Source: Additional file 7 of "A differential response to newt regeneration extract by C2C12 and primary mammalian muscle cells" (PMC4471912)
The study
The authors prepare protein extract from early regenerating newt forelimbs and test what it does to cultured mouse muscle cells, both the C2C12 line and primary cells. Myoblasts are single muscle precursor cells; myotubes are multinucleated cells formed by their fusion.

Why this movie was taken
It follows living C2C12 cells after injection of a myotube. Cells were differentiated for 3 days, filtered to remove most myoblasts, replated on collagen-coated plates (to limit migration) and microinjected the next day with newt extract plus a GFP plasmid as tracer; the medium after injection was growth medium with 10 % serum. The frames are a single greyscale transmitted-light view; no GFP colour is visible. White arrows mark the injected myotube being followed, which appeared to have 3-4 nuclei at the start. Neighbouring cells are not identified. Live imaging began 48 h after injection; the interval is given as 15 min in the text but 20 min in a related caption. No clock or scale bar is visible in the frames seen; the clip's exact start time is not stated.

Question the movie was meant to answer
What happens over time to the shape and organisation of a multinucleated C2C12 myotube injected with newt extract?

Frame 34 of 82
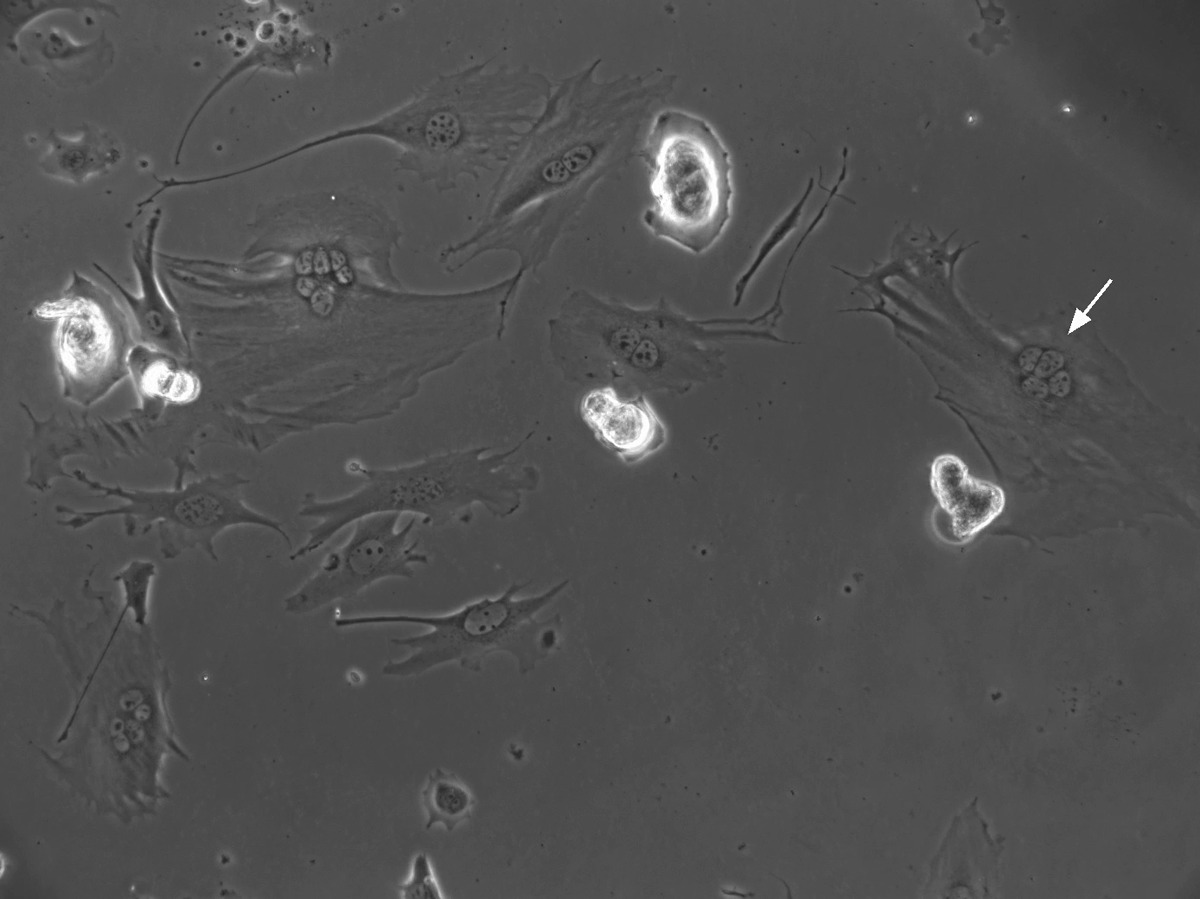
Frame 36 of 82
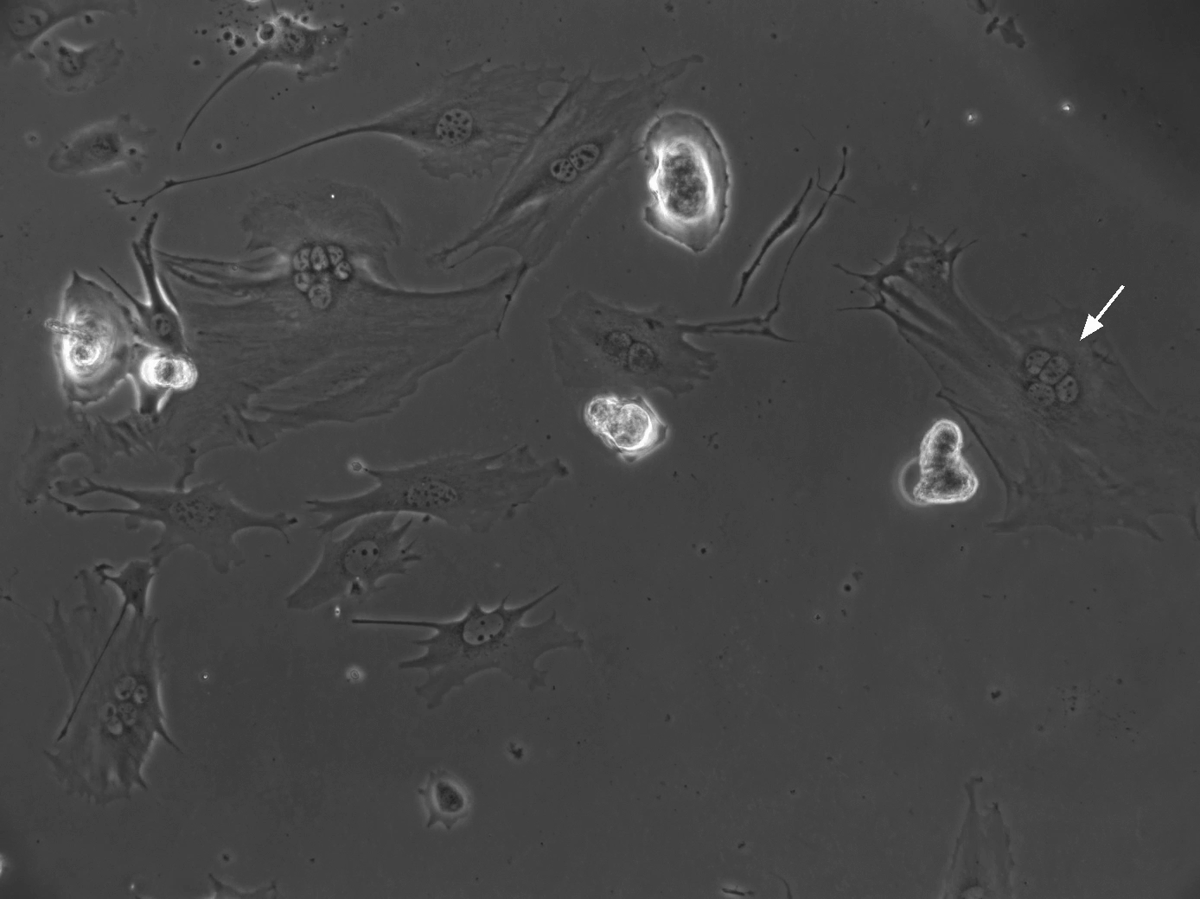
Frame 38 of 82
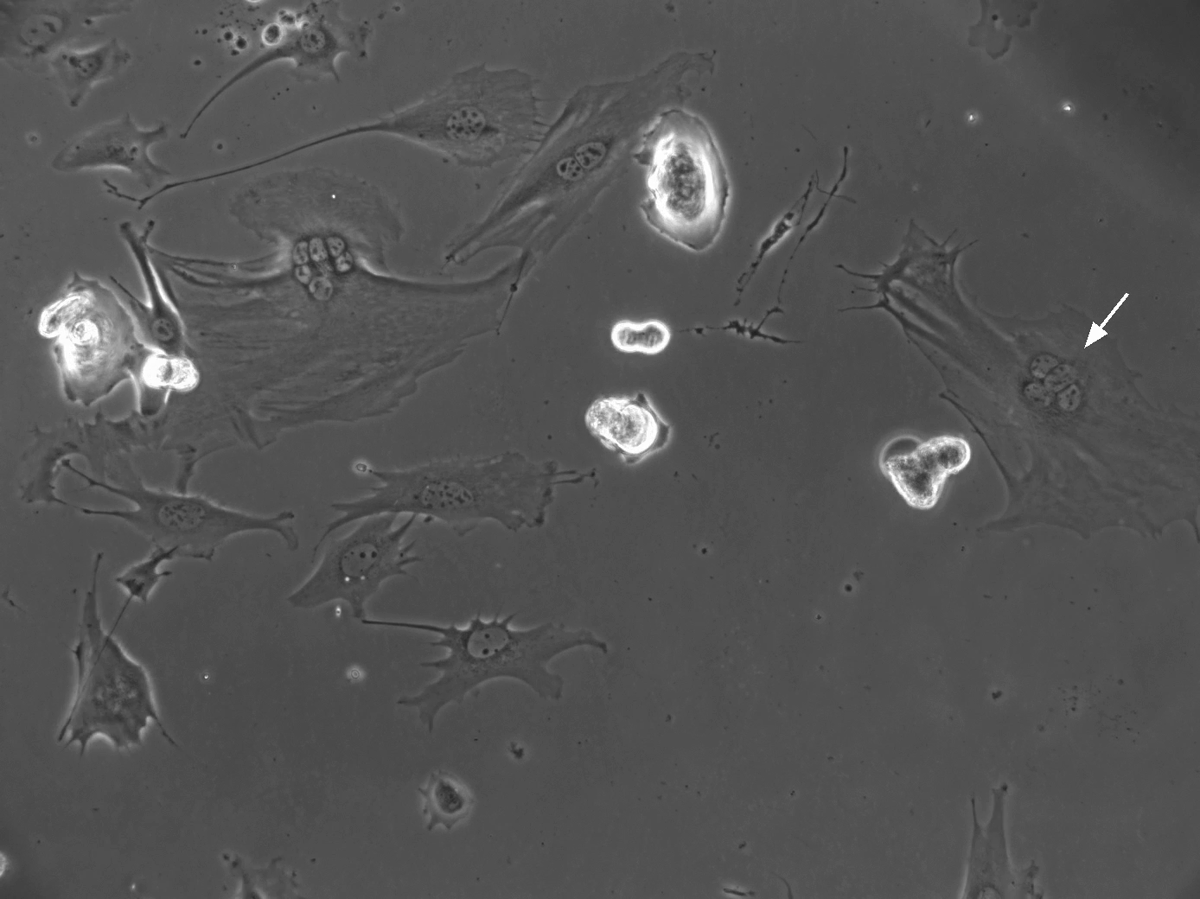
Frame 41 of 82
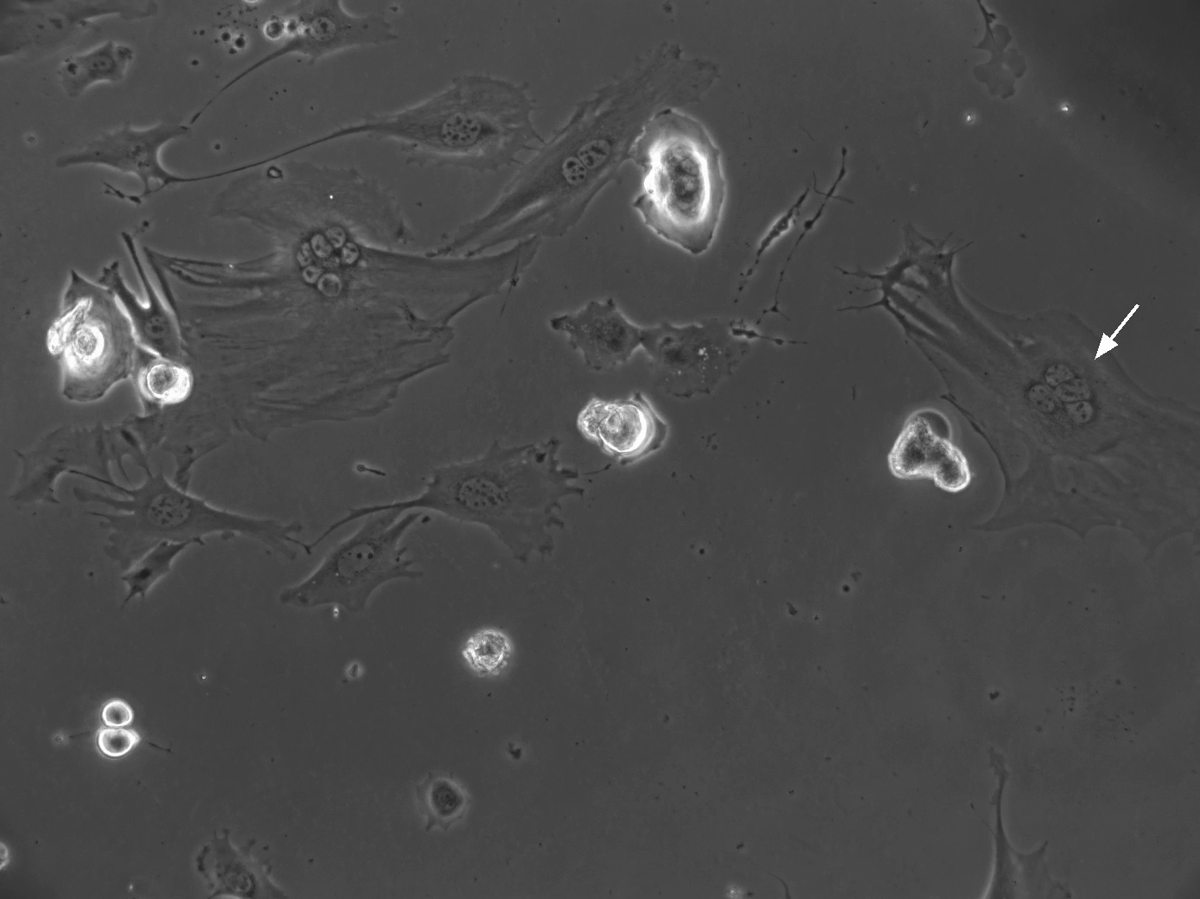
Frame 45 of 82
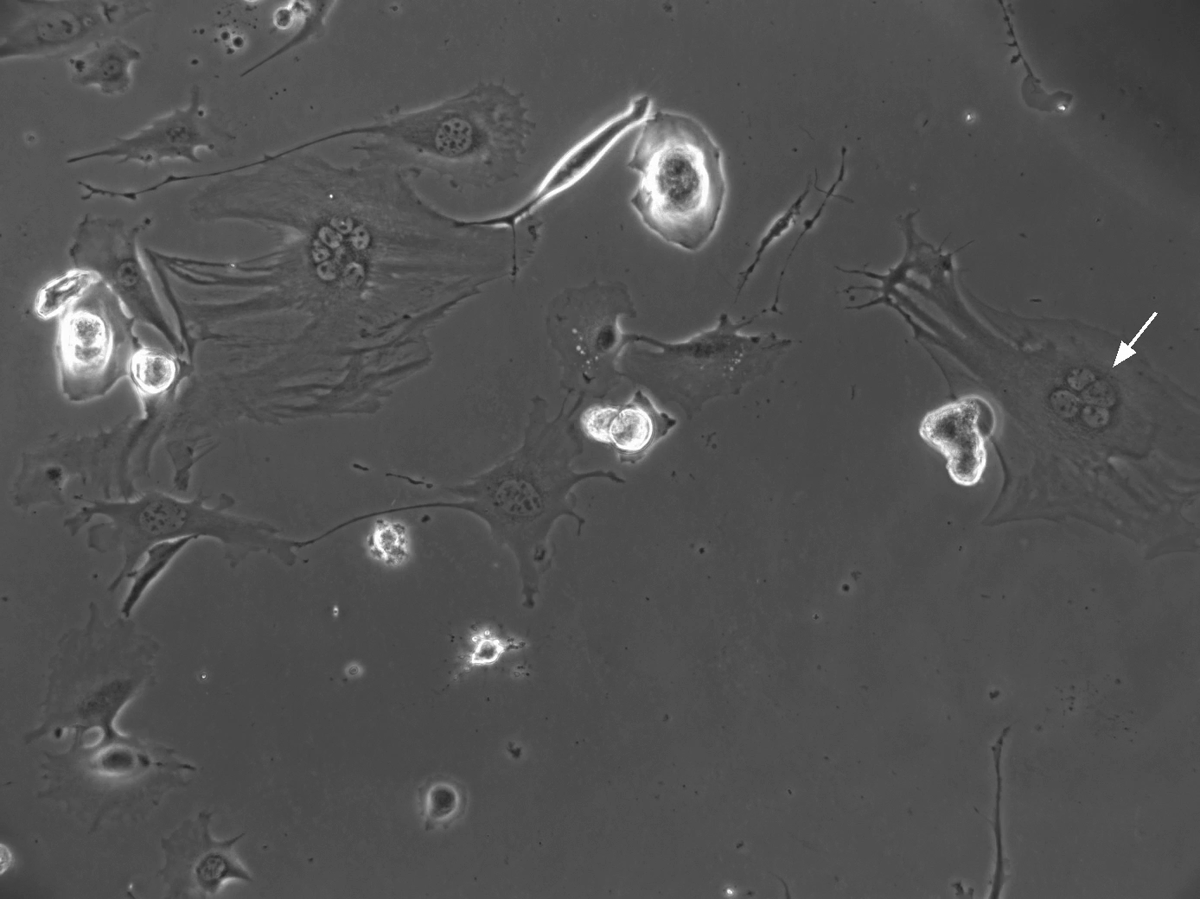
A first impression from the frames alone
A cell with five or six nuclei, not marked as injected, divides into two. Frames: five or six nuclei are outlined at 37, dissolve together at 38, round to a sphere at 39 and become two bodies by 41. This is the same sequence as in the injected cell, in the same dish, without a marker. Established: differentiated myotubes are normally postmitotic. Inference: small or young syncytia may be pushed into mitosis by replating and 10% serum alone, or the cell became multinucleate by failed cytokinesis rather than fusion. It acts as an unplanned internal control that weakens attribution to the extract.

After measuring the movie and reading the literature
A cell with many small nuclei divides in two
In a newt-extract experiment, one unmarked mouse muscle-line cell with five or six small nuclear compartments rounded up and divided in two, and its modest size suggests a dividing cell with a fragmented nucleus rather than a six-cell fusion, although no DNA or muscle stain tests this.

What cannot be tested comes first. The movie has no DNA stain, no muscle-marker stain and no GFP channel, and no film of buffer-injected C2C12 cells is supplied. Genome content, differentiation and injection status of the cell are therefore unknown.

The event itself is real. One unmarked flat cell enters from the bottom of the field with five, possibly six, nuclear compartments inside a single outline. The outlines disappear together at frame 38 as the cell retracts. It is a sphere at 39-40, two spheres at 41 and two spread cells by 43-48. This is mitosis, not tearing.

'Six nuclei' probably does not mean six genomes. Five compartments sum to 1084-1184 square pixels, against 745-815 for the one daughter nucleus that could be measured. The rounded cell measures 1572-1809, against 1046-1668 in three unmarked single-nucleus cells. It is thus at the top of the range: too small for six fused cells, but a doubled genome is not excluded. Nuclear area also depends on cytoplasm, so this is inference. The second daughter's nuclear number is unresolved.

One other lineage shows directly how such cells can arise. A two-compartment cell divides at frames 3-6; one daughter again has two compartments by 10-12, with no fusion seen, and divides at 45-47. Overall, I saw 12 divisions. Parents had more than one compartment in 4 clear and 1 probable case; without the arrowed cell, 3 clear and 1 probable of 11. Two of those three are mother and daughter, so only two unmarked lineages are clear.

The arrowed cell passes through the same steps: outlines lost, two chromatin bars, two daughters. The paper's still figure and text call this a fragmenting myotube and do not mention neighbours. Its nuclei are larger (sum 1739, one daughter 1271), so it may be a different kind of cell.

As an internal control the finding is weak. Between 25 and 60 cells were injected, and absence of an arrow is not absence of injection. The paper also reports no re-entry in buffer-injected multinucleated cells, which counts against serum alone. The fair conclusion is narrower: in this dish, division of a cell that looks multinucleate is not unique to the arrowed cell, so that single film does not by itself show an extract effect.

Dividing micronucleated HeLa cells and binucleated human cells are known, while forced mouse myotubes usually fail in replication. What remains new is one C2C12 example with five or six compartments and no dominant nucleus. The primary-cell movie gave no clear counterpart.

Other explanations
1. Failed cytokinesis giving a doubled genome: about 17%. For: rounded size allows doubling; binucleated human cells divide in a bipolar way. Against: 5-6 unequal small compartments rather than two full-size nuclei, unless also fragmented. 
2. Small true myotube made by fusion and driven into mitosis by replating and 10% serum (or extract): about 15%. For: differentiated, filtered culture; the injected four-compartment cell has larger nuclei (sum 1739 px2 at frame 36; one daughter 1271 px2 at 82, n=1), so larger multi-nucleus cells do divide here. Against: this cell's size is too small for six fused cells; forced mouse myotubes fail to complete replication. No muscle-marker stain. 
3. Overlapping cells, splice or focus artefact: under 3%; the cluster moves as one for about 25 frames and divides once. 
The remainder is unassigned. Separate question, compatible with all: was it injected? 25-60 myotubes were injected, GFP is not shown and the cell came from off-field, so it cannot serve as a clean uninjected control.

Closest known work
Nearest: PMC7502055 (opened): HeLa cells with micronuclei can divide many times, and a minority of micronuclei rejoin the main nucleus. Same: fragmented nuclei pass through mitosis. Differs: HeLa, drug-induced, micronuclei beside a main nucleus. What is left as new: one C2C12 cell with 5-6 compartments and no dominant nucleus, in a myotube-enriched culture. 
PMC5355243 (opened): binucleated human cells from failed cytokinesis divide in a bipolar way. Differs: two nuclei, asbestos. 
PMC2903488 (opened): reactivated mouse myotubes do not finish replication and die or suffer mitotic catastrophe. 
PMC13612385 (opened): mammalian muscle cells lose centrosomes on differentiation; newt muscle keeps them. Context. 
PMC7281535 (opened): fused immortalized myoblasts pass through mitosis with merged genomes, which supports rival 2 in principle. 
PMC13672370 (opened, a check, search words not found; abstract only): mitotic slippage gives deformed nuclei. 
Ten or fewer abstract searches cannot show absence from print.

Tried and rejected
Overlapping cells (rejected: one outline, moving as a unit). Splice (none seen). Clean uninjected control (rejected: no GFP, entered from off-field). Rate in hours (rejected: 15 min in text, 20 min in caption, and still-panel times do not fit a fixed frame interval). My earlier statement that the cell is no bigger than ordinary dividing cells was too strong: smaller single-nucleus parents at 1046-1085 px2 exist, and the 1598 px2 cell used as an ordinary comparison probably had two nuclei. My earlier statement that the second daughter shows no cluster is replaced by 'not resolved'. Slipped contours were discarded. Sphere-based volumes (parent 12-14 thousand, daughter 15-18 thousand px3) were not used as evidence because the cells are flat.

